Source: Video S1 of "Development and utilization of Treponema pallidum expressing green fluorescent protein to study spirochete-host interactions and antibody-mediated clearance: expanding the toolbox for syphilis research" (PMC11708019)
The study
The authors engineer the syphilis spirochete Treponema pallidum subsp. pallidum (Nichols strain) to make green fluorescent protein (GFP) constitutively, by replacing the tprA locus with a gfp-kanamycin resistance cassette. They use the strain to study interactions with host cells and the effects of antibodies. Spirochetes are grown with Sf1Ep cottontail rabbit skin epithelial cells.

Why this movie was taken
It is part of the basic description of the new strain grown in vitro; a companion movie shows a control strain carrying only the resistance gene. The caption calls it epifluorescence of the GFP strain. The related still figure shows spirochetes in suspension after release from Sf1Ep cells with trypsin-EDTA; the same preparation is likely here but not stated. Single greyscale panel, no labels. Its look could also fit darkfield, so the imaging mode is not certain. The large round bodies and bright spots are not identified. Frame interval and scale are not given.

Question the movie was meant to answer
Can the engineered spirochetes be seen individually, and what, if any, movement do they show?

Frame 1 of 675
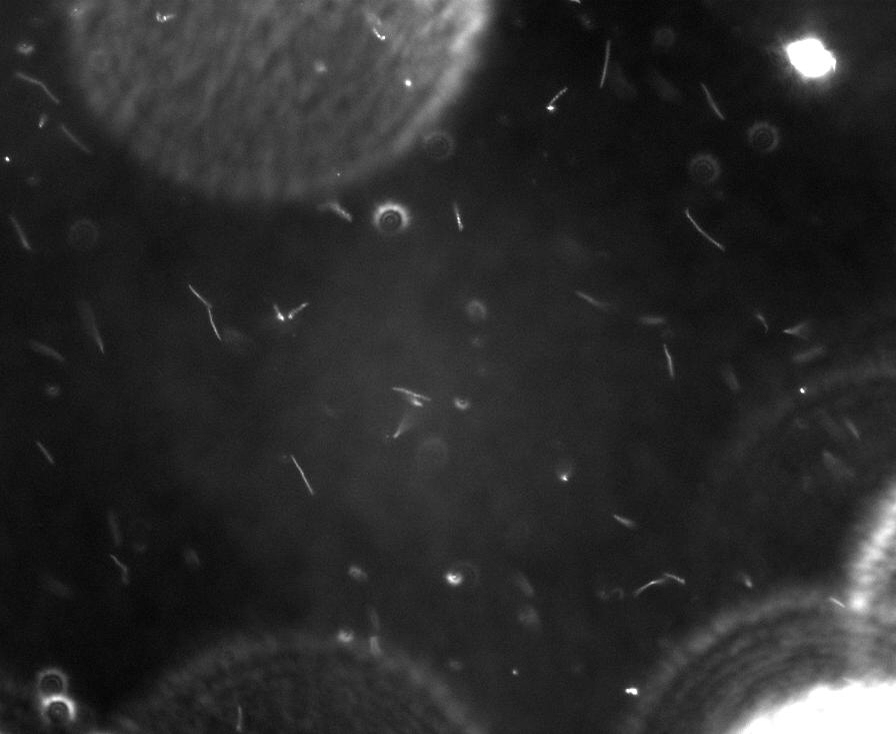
The spirochetes are dispersed in fluid as separate thin cells, most of them apparently unattached to the large round bodies, which may be rounded, out-of-focus Sf1Ep cells but are unidentified. *Treponema pallidum* is a long, very slender bacterium whose flagella lie in the periplasm, wrapped around the cell cylinder beneath the outer membrane. In earlier work, motors near each pole turn these filaments against the cell body, so the whole cell rotates, undulates and flexes. That drives travel well in viscous or gel-like surroundings such as tissue, but usually poorly in thin liquid. The engineered strain makes GFP constitutively, and the movie asks whether single cells can be seen and whether they still move.

Individual cells can already be resolved: some lie straight and a few show a fine beaded texture, probably the helical wave of the body. Others are bent, and one long form is kinked near its middle, which could be a flexing cell, a dividing cell or two cells touching. Blurred and foreshortened cells show that the population is suspended through some depth. The ringed bodies would also fit scattered light, so brightness alone cannot prove GFP expression. A single frame cannot show motility; bent shapes only hint at flexing.

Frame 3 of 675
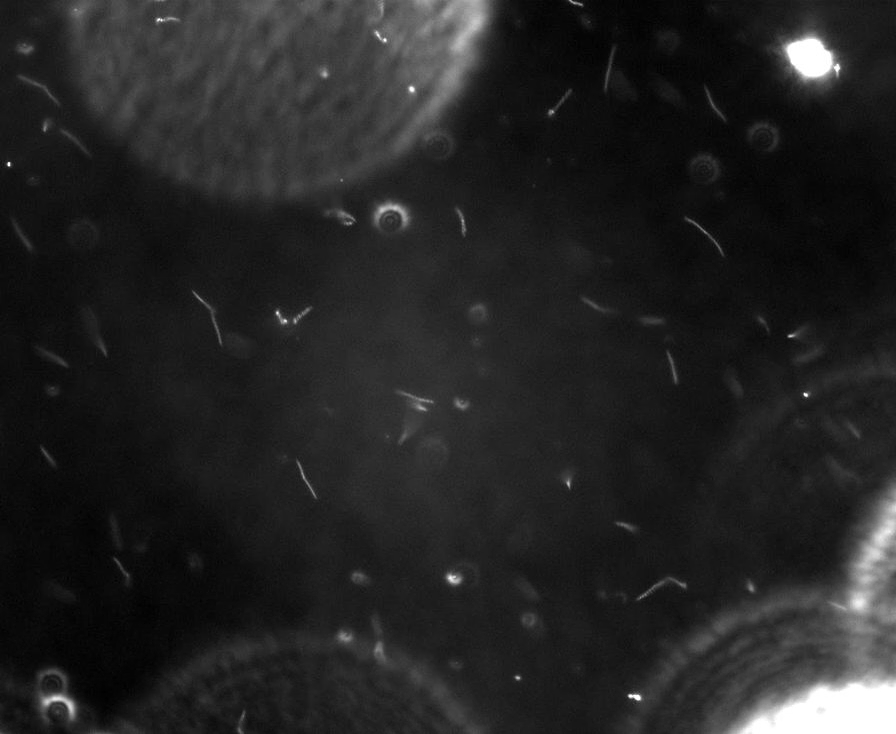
The free spirochetes are drifting passively with the fluid while some also change shape individually, the first sign in this movie of possible cell movement. Most thin cells shift a short way in a shared direction, and small bright spots move with them, so this displacement is not evidence of swimming. The large round bodies and the brightest ringed bodies barely move, perhaps because they are settled or attached.

Drift cannot explain the differing shape changes. A short cell beside the bright ringed body goes from nearly straight to curved, a long cell bows more evenly, and another, hooked at its free end, straightens and shows a clearer beaded wave. Periplasmic flagella turning against the cell body probably cause this flexing and rotation, although thermal tumbling of a bent cell or a small focus change could look similar across so few frames. The long kinked cell keeps its bend as it drifts, so its nature remains unresolved.

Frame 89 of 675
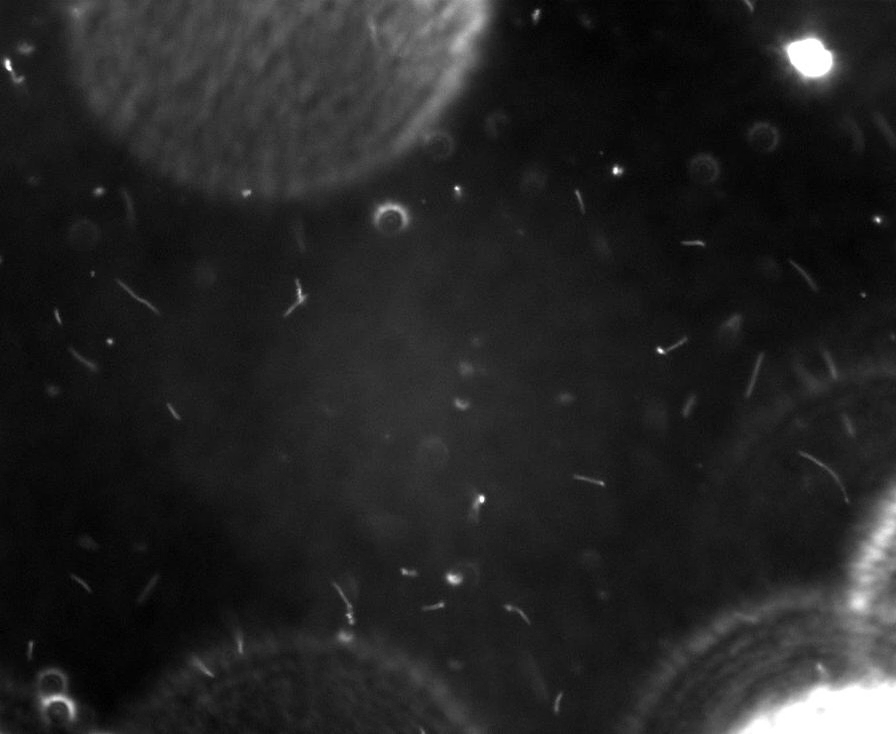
The free spirochetes keep bending and rotating while the fluid carries them, but the main change is that some of them stop. Just outside the upper round body, a blurred cell drifts and flexes, meets the leading end of a long cell at about frames 51–61, then halts. The long cell and a nearby bright spot travel on, while the halted cell stays there, nearly upright. Over the upper round body, another cell swings round until it lies along the stream by about frame 25 and then holds its place. Both look captured, probably by one end, though whether on host material or glass is unclear. In culture with epithelial cells, *T. pallidum* can attach stably by one pole with the other left free [PMC13720188].

Most other cells follow roughly parallel paths, and none clearly swims against the stream. The long kinked cell in mid-field looks more flexible than I first noted: it opens into a smooth bow, kinks again and curves as it drifts. The beaded V-shaped form separates into two pieces that travel near each other, so it was probably two cells. Some cells foreshorten into bright spots as they tip toward end-on.

Periplasmic flagella probably drive the repeated bending, with fluid shear and Brownian tumbling adding to it.

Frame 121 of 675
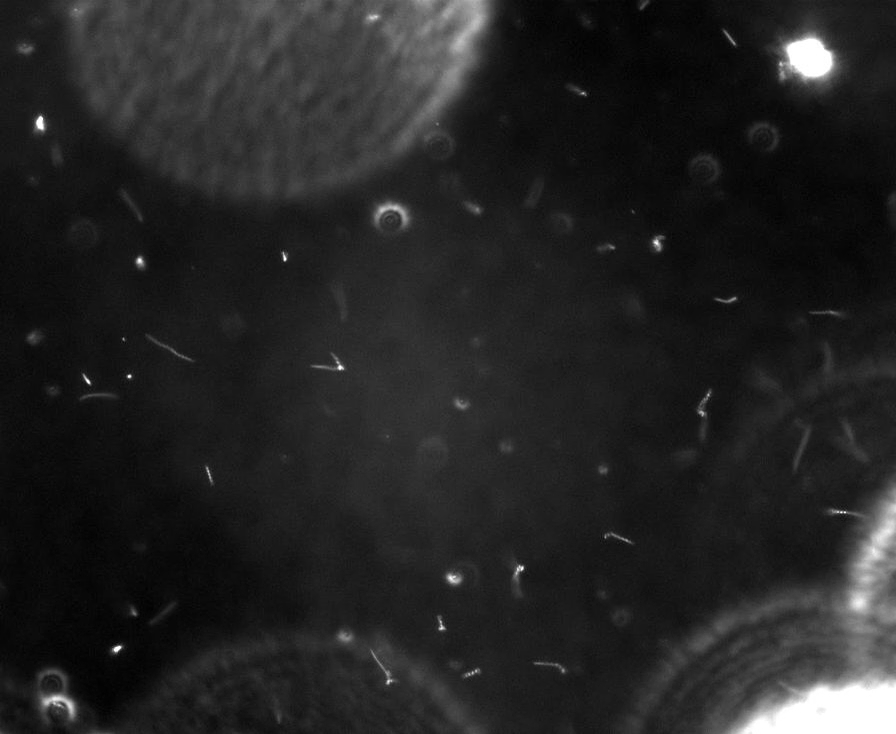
The spirochetes go on flexing as the fluid carries them, and the clearest change is a progressive folding at a hinge. In the V-shaped form near the upper round body, two arms stay joined while the angle between them narrows from wide open, through roughly a right angle, to acute. The steady closing could be one cell folding at a flexible midpoint, two cells held end to end, or a fixed V turning in depth.

Other cells behave differently within the same stream. One bowed cell swings level and reverses its curve, and another develops a hook at one end with a beaded body. A long cell stays almost straight, with only slight waviness. Such variety fits periplasmic flagella bending cells individually, though rolling and tumbling could contribute.

Small bright particles share the downstream drift, so there is still no evidence of swimming. Over the upper round body, a form stays nearly in place but shortens and brightens, consistent with a tethered cell tipping end-on.

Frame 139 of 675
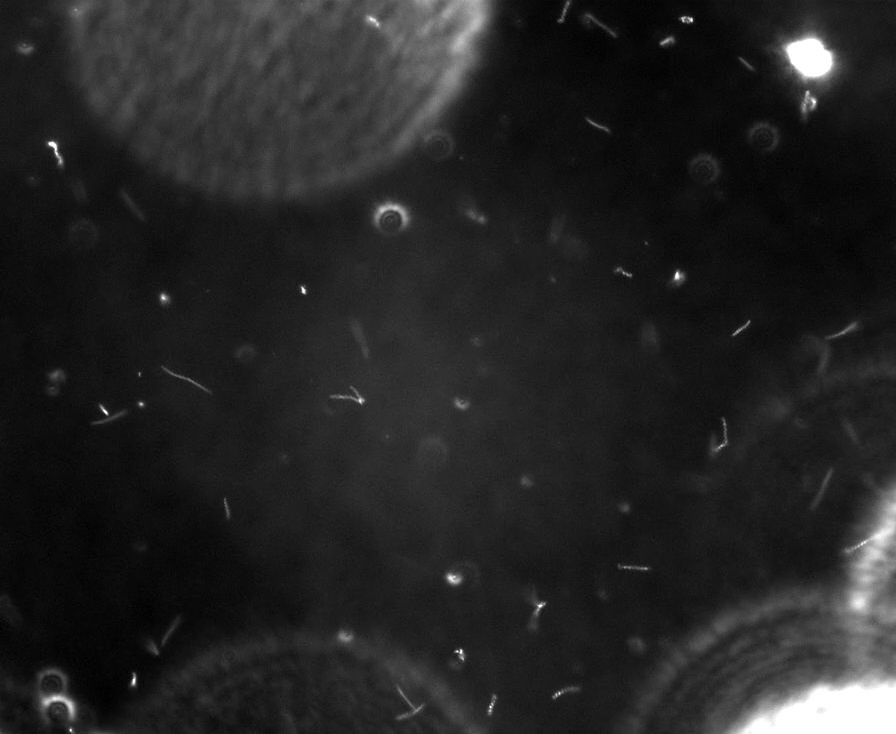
The spirochetes continue to change posture within the shared drift, and several now unfold, so bending looks reversible rather than a one-way collapse. Near the bright ragged body, a shallowly bent cell straightens while its long axis swings from level to oblique. A hooked, beaded cell in the lower half also opens into an almost straight rod. Flexing by periplasmic flagella could explain these changes, but a curved cell rolling until its bend faces the viewer would look similar.

Not every form opens: the two-armed form in mid-field stays sharply folded and joined as it drifts, which fits a persistent hinge or a linked pair better than chance overlap. A compact looped form emerges beside the bright body and moves off downstream; it may have come loose or merely passed by.

Over the upper round body, the nearly stationary form lengthens again, supporting a tethered cell that swivels. Tiny particles still keep pace with the free cells, so no swimming is evident.

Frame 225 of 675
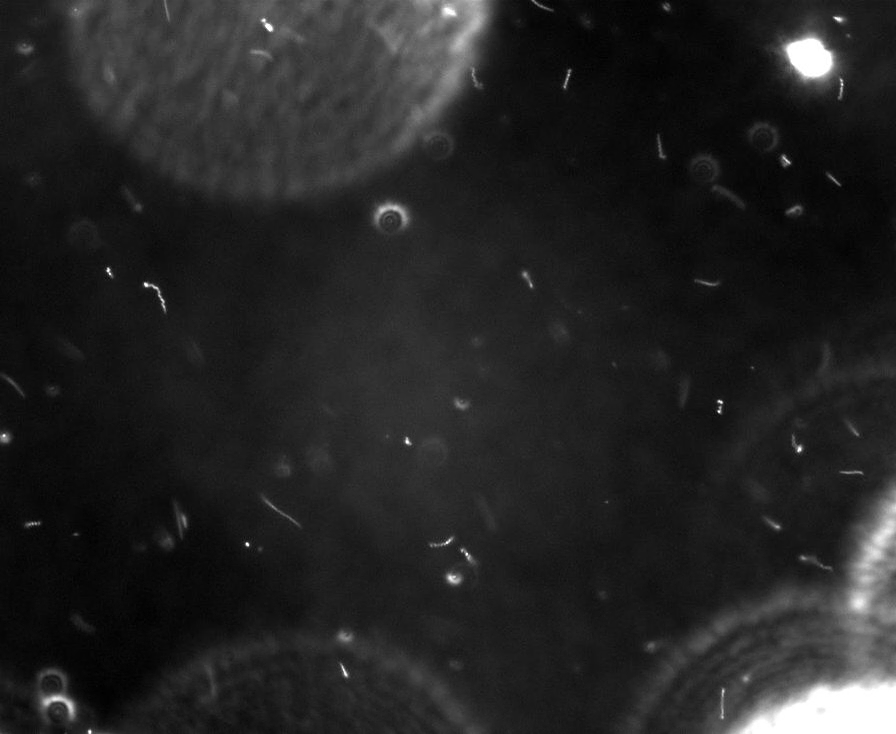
The spirochetes keep changing shape within the same drift, and the two-armed mid-field form comes apart. Its fold first closes further, until by about frames 153–165 the two arms lie almost side by side. The pair then lengthens into one bent line, as if the arms slide or swing past each other, and by about frame 213 it is two separate beaded rods with a gap. A fixed V is therefore unlikely. Two linked cells, perhaps incompletely divided or merely stuck together, could be parting, but one long cell whose middle has tipped out of focus would look the same.

Near the right-hand round body, one cell arches and relaxes as it turns, while a beaded cell hooks, straightens, then shortens to two bright spots, probably by tipping toward end-on. Periplasmic flagella plus tumbling could produce both. Tiny particles still travel with them, giving no sign of swimming.

The stationary cell over the upper round body swings out of its end-on pose at about frames 157–165 and lies straight along the stream again. Returning to the same line suggests that one end is held while the rest swivels. A filament at the right-hand body's edge also holds its place, and the halted cell beyond the upper round body bends its free end by the close of the interval. Attachment seems likely, though to cell or glass is unclear.

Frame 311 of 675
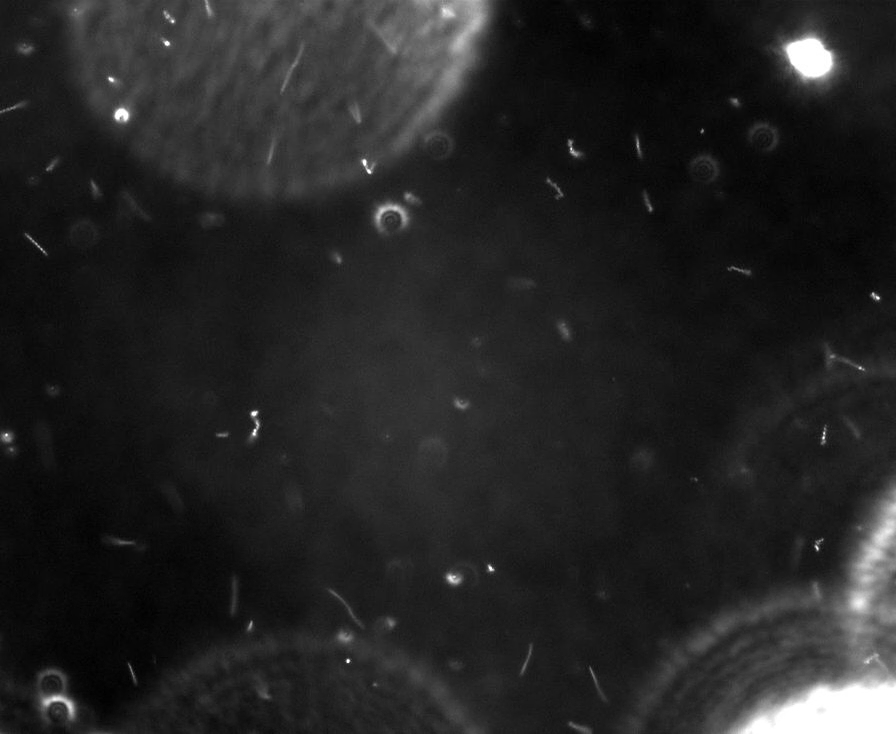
The spirochetes are still carried by the stream, but one cell that holds its place now gives a cleaner test of flexing. Just outside the upper round body, the halted filament barely shifts while its neighbours pass. Its free, downstream end curls into a short hook at about frames 225–241, then the whole cell straightens. A tethered cell bending its free part would explain this, with periplasmic flagella probably driving it, although flow could also wag it. It looks longer and then bent again near the end, but a blurred body drifts across it just then, so that change may be overlap.

The two mid-field segments drift steadily farther apart as separate rods, so the earlier folded form was most likely two loosely linked or touching cells, not one flexible filament. Whether they were daughters of a division cannot be told.

The bright wavy cell keeps its knobbed end and kinked shape for most of its path, turning gradually steeper, and a nearby long cell stays gently bowed. Bending is thus uneven among cells. The wavy cell's travel matches that of small particles, so it shows no swimming. The filament at the right-hand body's edge still holds its place, now meeting or overlapping a beaded cell.

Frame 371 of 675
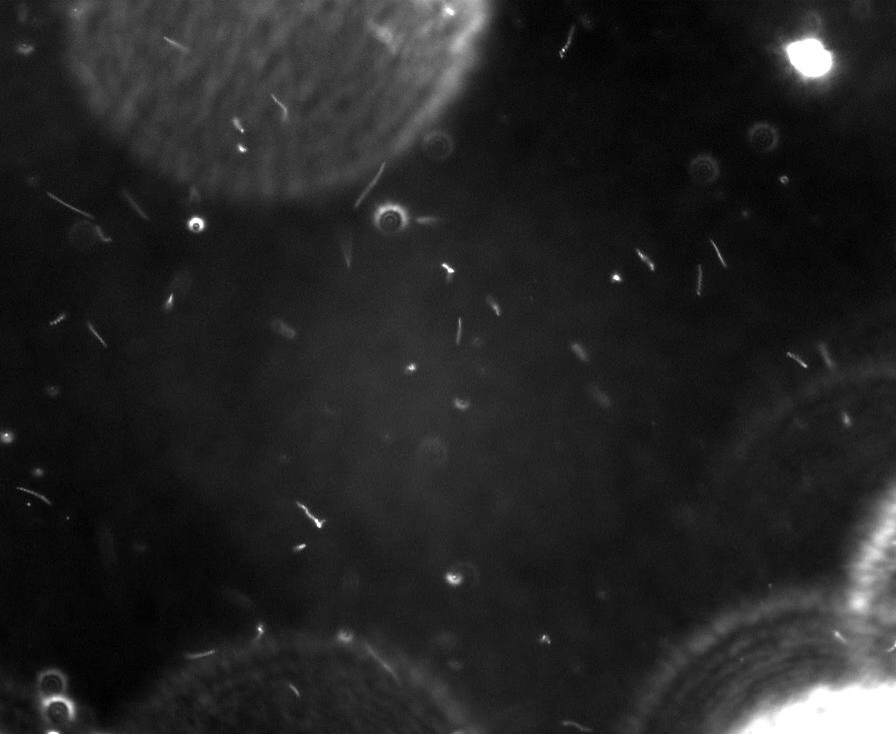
The free spirochetes remain suspended passengers whose bodies vary from stiff to strongly changing. The bright wavy cell turns over as it drifts: its knobbed end moves from the upstream side round to the downstream end, and its kinked body comes to look like a straighter, wavy rod. Because its bends had hardly changed for so long before this, shear or tumbling of a fairly stiff corkscrew explains the turn at least as well as active bending. A long filament leaving the upper round body stays nearly straight throughout.

A folded, beaded cell passes across the bright ringed body, opens into a gentle arc just beyond it, then shortens. It does not stay, so this is a brief encounter or overlap in depth rather than adhesion.

The filament holding place beyond the upper round body is now mostly straight and steady, which supports attachment but weakens it as evidence of continuous active flexing. At the right-hand body, the beaded cell moves away while the upright filament remains, so their meeting was transient. Free cells still keep pace with small particles, giving no sign of swimming.

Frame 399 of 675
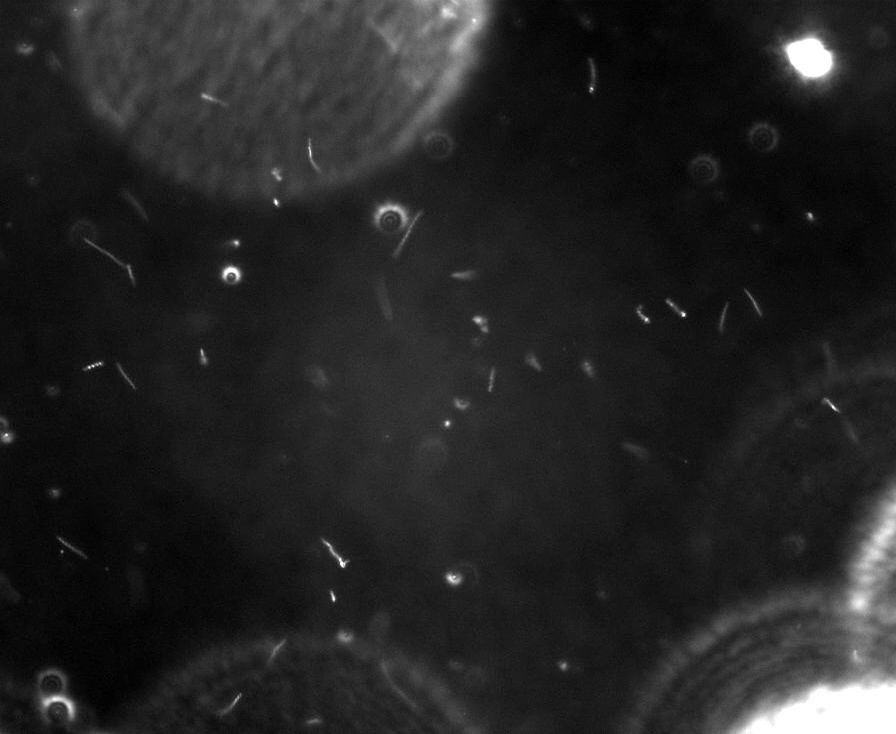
The spirochetes continue to flex without propelling themselves, and a small bright ringed body below the upper round body now serves as a passive tracer. Being round, it cannot be a swimming spirochete, yet it moves downstream about as far as the nearby cells, so flow accounts for their travel; ringed bodies are therefore not all settled, as I first implied.

The best flexing comes from a cell skirting the right-hand round body: it goes from nearly straight to hooked, kinks, hooks again and straightens within one short stretch of drift. Such repeated reversal fits bending by rotating periplasmic flagella better than a single passive turn, though rolling of a curved cell remains possible. At the opposite side, a short cell curves and then straightens into a row of regular beads, probably its helical wave.

The long filament crossing the large ringed body stays straight and passes on, so it did not adhere. The two place-holding filaments remain, still consistent with attachment.

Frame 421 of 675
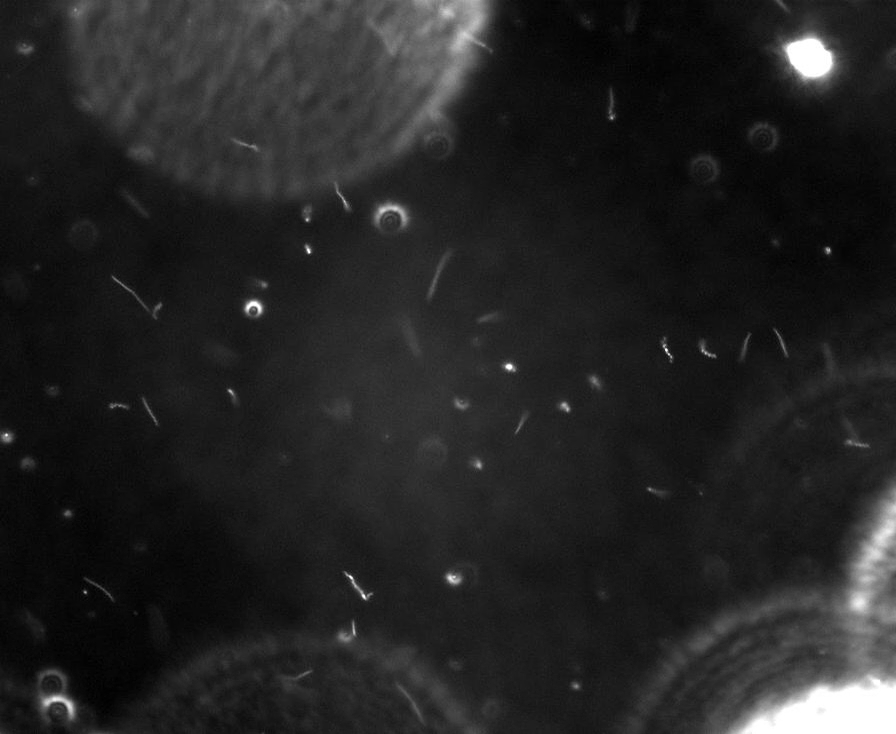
The spirochetes keep bending in both directions while the stream carries them, and the clearest case is a cell leaving the lower edge of the upper round body. It arches one way, straightens, bows the opposite way and ends gently kinked, turning rather little overall. Reversing curvature fits periplasmic flagella bending the cylinder, although a curved cell rolling about its long axis would also appear to flip.

At the far left, a long cell's short end segment swings from a shallow angle to folded back beside the main shaft. The shaft stays straight, so the bending is confined to one hinge: a flexible end, or a second cell attached there. In mid-field, a compact hooked cell extends into a beaded rod, then shrinks to a bright spot, most simply by tipping end-on.

The small ringed tracer travels with nearby cells, so swimming remains unsupported. The long filament beside the large ringed body leaves almost straight, and both place-holding filaments remain.

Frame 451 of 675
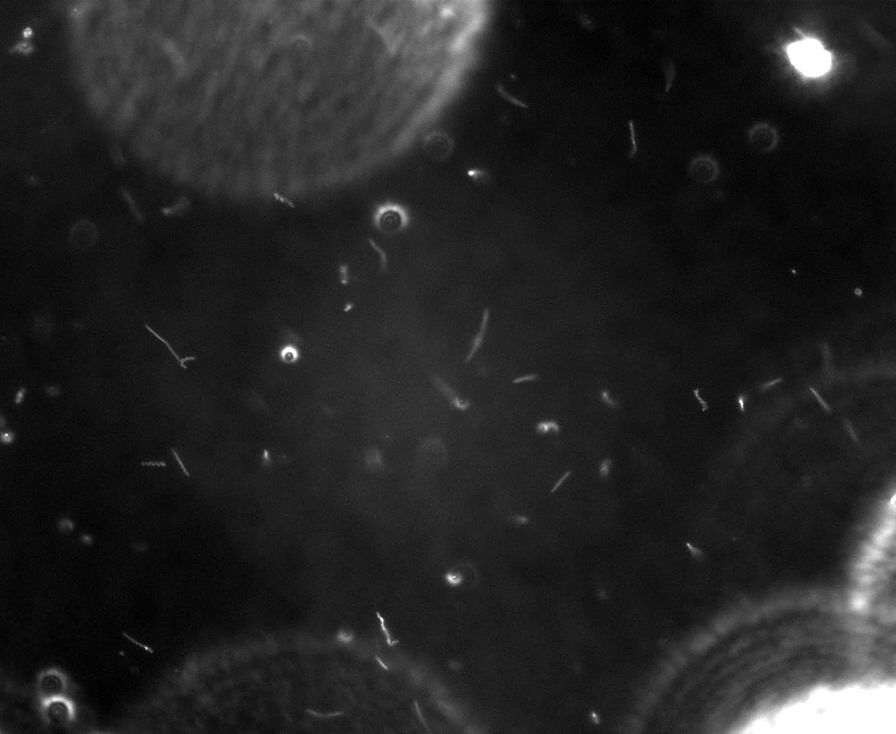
The spirochetes keep flexing within the stream, and the cell that left the lower edge of the upper round body shows it most clearly again as it passes beneath the large ringed body: it bows one way, reverses its curve, nearly straightens, then ends in a shallow S while its long axis turns little. Opposite bends, repeated by one individual over two intervals, fit periplasmic flagella working against the cylinder, though a rolling curved cell could contribute.

At the far left, the folded end segment swings back out to roughly a right angle and shows beads, while the main shaft stays straight. The hinge is therefore reversible, but a flexible end and an attached second cell remain indistinguishable. Just below it, a curved cell straightens into a regular zigzag, probably its helical wave.

In mid-field, a bright spot opens into a small arch, supporting the idea that some spots are cells seen end-on. A blurred cell drifts over a stationary ringed body, which may be only overlap in depth. Free cells broadly keep pace with the ringed tracer, and both place-holding filaments remain, so swimming is still unsupported.

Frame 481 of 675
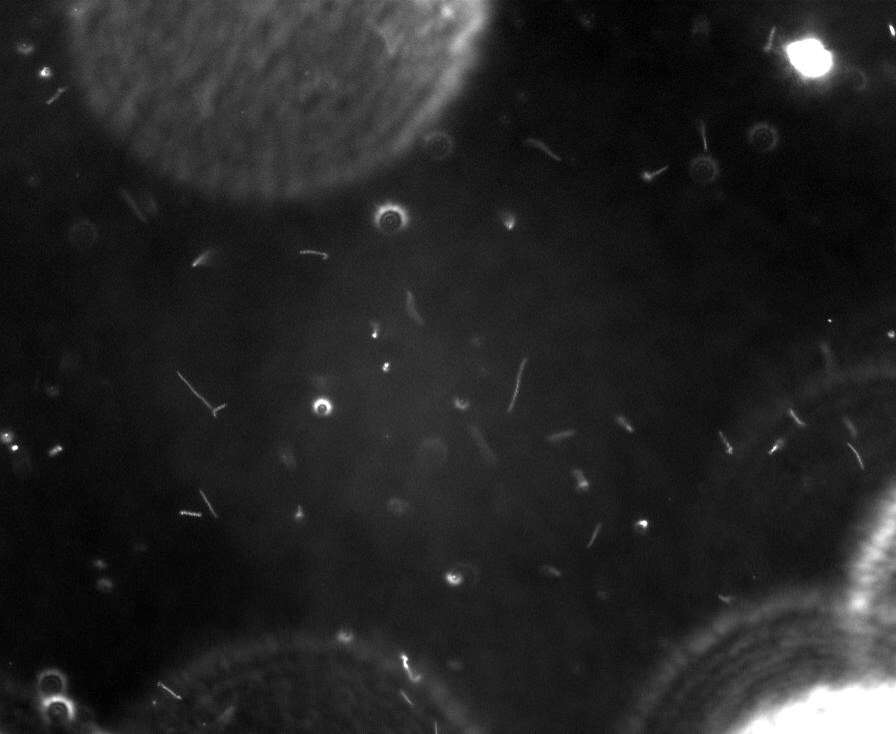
The spirochetes continue to bend as the stream carries them, most clearly in the cell drifting away below the upper round body. Its regular beaded zigzag, probably the helical wave, sags into a curve, straightens, then arches the other way with a hooked end. Rotating periplasmic flagella would explain this reversal, although a curved cell rolling would look similar.

The blurred cell noted over the stationary ringed body separates cleanly from it and keeps drifting, so that was overlap in depth, not adhesion. At the far left, the hinged end segment stays roughly at right angles to its straight shaft, so its bending pauses.

Most free cells still match the ringed tracer's travel. One beaded cell toward the bright ragged body moves at only about two-thirds of the usual speed and swings from upright to oblique, but it goes in the same direction; slower fluid nearer a surface is a simpler explanation than swimming. Both place-holding filaments remain, and a third over the right-hand round body, in the same spot since the opening frames, also looks attached.

